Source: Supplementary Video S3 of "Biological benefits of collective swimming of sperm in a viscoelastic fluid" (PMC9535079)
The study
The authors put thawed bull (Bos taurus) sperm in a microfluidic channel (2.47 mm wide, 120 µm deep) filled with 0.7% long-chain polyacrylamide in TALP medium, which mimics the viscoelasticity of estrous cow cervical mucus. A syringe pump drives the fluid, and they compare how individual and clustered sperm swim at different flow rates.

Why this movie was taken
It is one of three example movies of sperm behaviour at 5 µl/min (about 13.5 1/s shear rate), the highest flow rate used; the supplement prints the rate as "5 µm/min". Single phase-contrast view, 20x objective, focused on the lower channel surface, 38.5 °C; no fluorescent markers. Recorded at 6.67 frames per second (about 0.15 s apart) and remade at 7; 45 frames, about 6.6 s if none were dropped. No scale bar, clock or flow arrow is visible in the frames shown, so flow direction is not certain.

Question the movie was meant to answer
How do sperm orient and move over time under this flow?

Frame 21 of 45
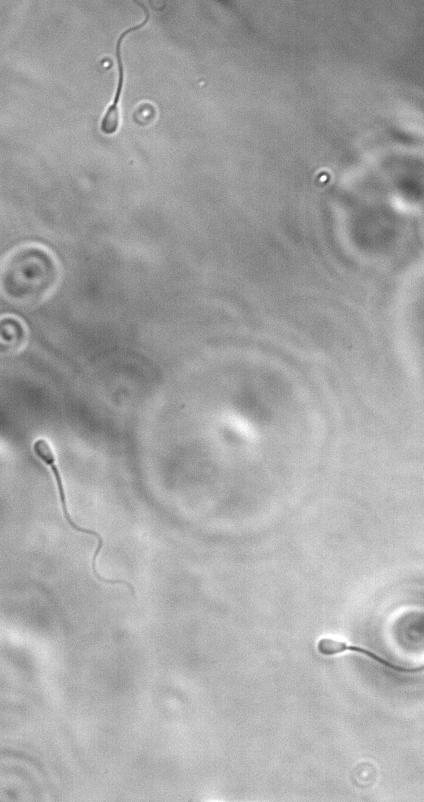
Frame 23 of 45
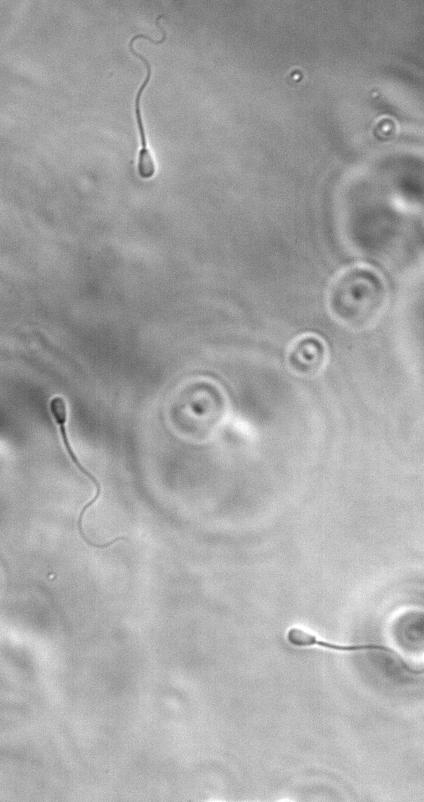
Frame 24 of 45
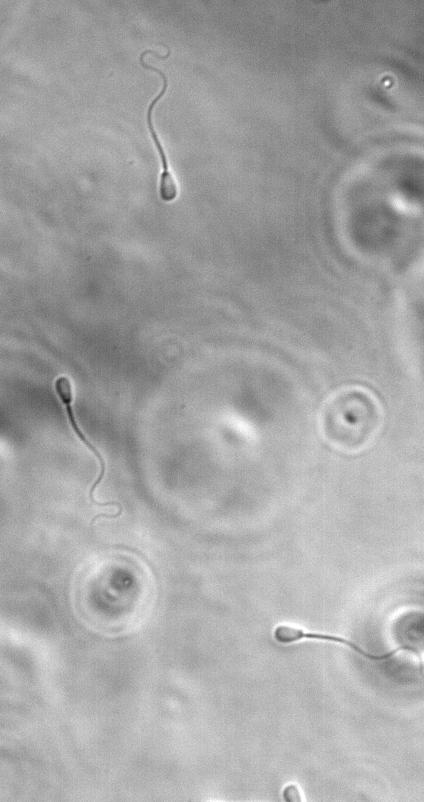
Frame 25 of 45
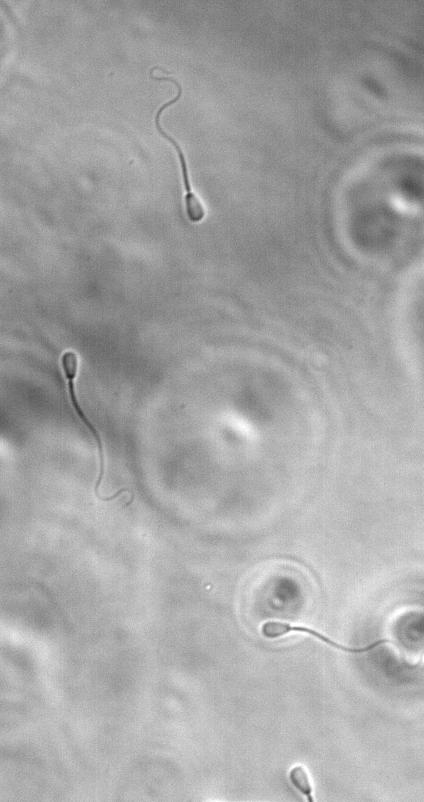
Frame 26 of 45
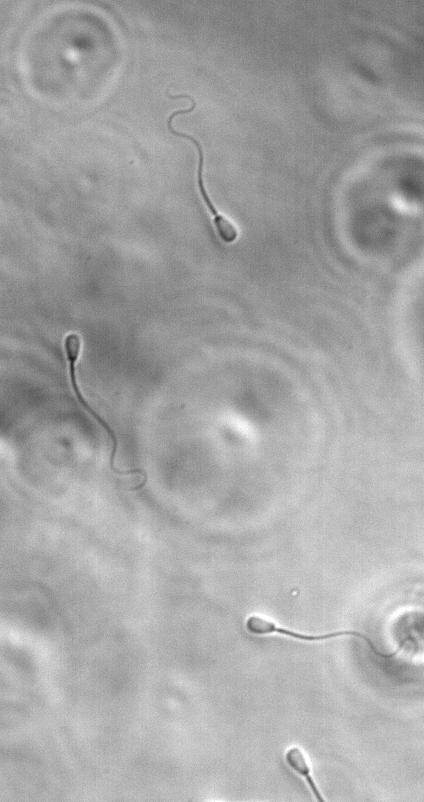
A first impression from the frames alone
The third sperm's turn speeds up after it passes broadside to the flow. Seen: the body axis hardly turns while the cell is tilted slightly upstream (about 1-3° per frame in frames 17-22). It then turns about 6-9° per frame through broadside and roughly 10-12° per frame as it nears downstream (my contact-sheet estimates). The notes give one average rate of about 60° per second. Inference: an intrinsic turn opposed by a shear-aligning torque would look like this, because that torque is largest at broadside and vanishes as the cell faces downstream. On this reading shear cancels much of the turn at broadside, so it is not too weak to matter; it fails only because this cell's own turning is slightly stronger. One track could then give both the intrinsic rate and the shear torque.

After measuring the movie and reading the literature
One sperm's turn downstream starts late, then quickens
One sperm crossing a flow of mucus-like fluid held its heading for about five frames and then swung to face downstream at a rising rate; its late start, and a second sperm's steady turn, fit poorly with a simple contest between the cell's own turning and the flow, but do not rule it out.

The reader saw a sperm enter from the top, swim across the flow, and turn downstream faster and faster. I traced all four sperm in the field, and the description holds for this one. In frames 18-22 the front of the cell keeps a heading of 98-101 degrees, just upstream of broadside, without measurable turning (+0.5 +/- 1.9 deg/frame). The whole-cell axis then turns at 7.4 +/- 0.6 and finally 10.6-11.9 deg/frame. The start of turning near frame 22 is the stronger feature. The later rise is seen only on the longest axis; on all three shorter ones, disturbed by undersampled beating, a constant rate fits better.

The explanation offered, a constant intrinsic turn opposed by a torque following the sine of heading, is not supported but not excluded. The tests that would settle it, many cells with and without flow at a faster frame rate, are not available. Of those I could run, some count against it. Fitted to the cell's whole near-axis track, it predicts an early turn of 5 deg/frame where none is seen (p 0.002-0.006). A second sperm, the only other fast turner and of the same handedness, passes through upstream at a steady 10.0 +/- 0.3 deg/frame, where such a torque should first help and then hinder; its fitted torque is 0.7 +/- 2.0 on the whole axis and -0.5 +/- 1.2 on the near axis over the same frames. One torque shared by both cells fits worse than separate values.

Other results favour the reader. Predicting the early headings from the later ones on one axis is only borderline at frame 18 and acceptable at 19-20. The shared torque is not zero (5.8 +/- 1.6 or 7.1 +/- 2.1). The second sperm's near axis over a longer stretch gives 4.1 +/- 1.0. And Fig 4B shows that this fluid does align sperm upstream at a lower flow.

I think it somewhat more likely that this cell's own turning began or strengthened, since both fast turners carry a flagellum bent on average to one side and the straight swimmer does not. That cause is untested: the tail was outside the frame before the onset, and bend does not track turning rate significantly (p 0.066). A change of tilt or height also remains possible; estimated drift rises but focus does not change.

The paper shows this sperm, unmarked, in Fig 5C and counts swept-away cells, without turning rates. The reader's model is already published for bovine sperm, with viscoelastic loss of rolling and asymmetric turning (PMC8387022). The other two movies show only straight swimmers. What remains is one real turn of a known kind, from which an intrinsic rate and a shear torque cannot safely be read.

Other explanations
1. Intrinsic rate minus sine shear torque (the reader's): about 25%. For: whole-axis f22-31 rms 1.6 deg, AICc 25.7 v 32.5 constant; beats constant on the near axis f18-31 (66.5 v 70.3) though quadratic is better (62.0); shared term nonzero; D near axis f26-36 has the right sign; and Fig 4B shows upstream alignment at 1.5 ul/min, so some aligning torque exists in the population. Against: late onset; D constant f28-35; fits by cell disagree (C +9.9 +/- 2.3, D +0.7 +/- 2.0, A -1.7 +/- 0.8, B -11.6 +/- 4.8; B covers few headings).
2. Tilt or height change, head carried faster than tail: about 15%. For: inferred drift of C rises 25 to 54 um/s. Against: head contrast 122-133 and distal tail contrast 16-20 stay flat (uncalibrated); such a torque should fade near downstream. The drift value assumes the cell swims along its axis.
3. Beat aliasing at 6.67 frames/s: about 10% for the later speed-up. For: shorter axes lose it; near-axis steps vary widely. Against: f27-31 turn is 42 deg on the whole axis.
4. Contact with passing particles (f20-21): about 5%, coincidence in time only.

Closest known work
Nearest: PMC8387022 (passages opened), Zaferani et al., eLife 2021, bovine sperm. Same: models net turning as intrinsic rate plus -A*shear*sin(theta), the reader's decomposition; viscoelasticity suppresses rolling; non-rolling cells turn by flagellar asymmetry, respond less to flow, and infrequent rolling reverses the turn. Left as new: one time-resolved turn of a swept sperm with a late onset; no new principle.
PMC4031982 (passages opened), Kantsler et al., eLife 2014: shear alignment plus chirality model; U-turns after flow reversal, slower at high viscosity. Differs: cells turn upstream, mean responses.
PMC9535079 (source, opened): behaviour counted, not turning rate; cites Tung 2015a (not opened) for circling v alignment.
PMC4804285 (search abstract only): passive human sperm rheotaxis.

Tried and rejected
- Head-only mirror-symmetry angle: too noisy. 
- First trace angles: quantised at 4 deg, replaced. 
- Bend v turning rate: not significant. 
- Video 2 as an instability test: shear terms from 0 to 15 fit equally (rms 2.10-2.18). 
- Whole-axis fit back-predicting near-axis headings: mixes axes; repeated on one axis and found borderline. 
- Focus proxies: no change in C, but no calibration. 
- Cell D after f36 left out: head at frame edge, barely moving. 
- Searches 26-28, 31-33, 36 found no plotted turning rate v heading for swept sperm.

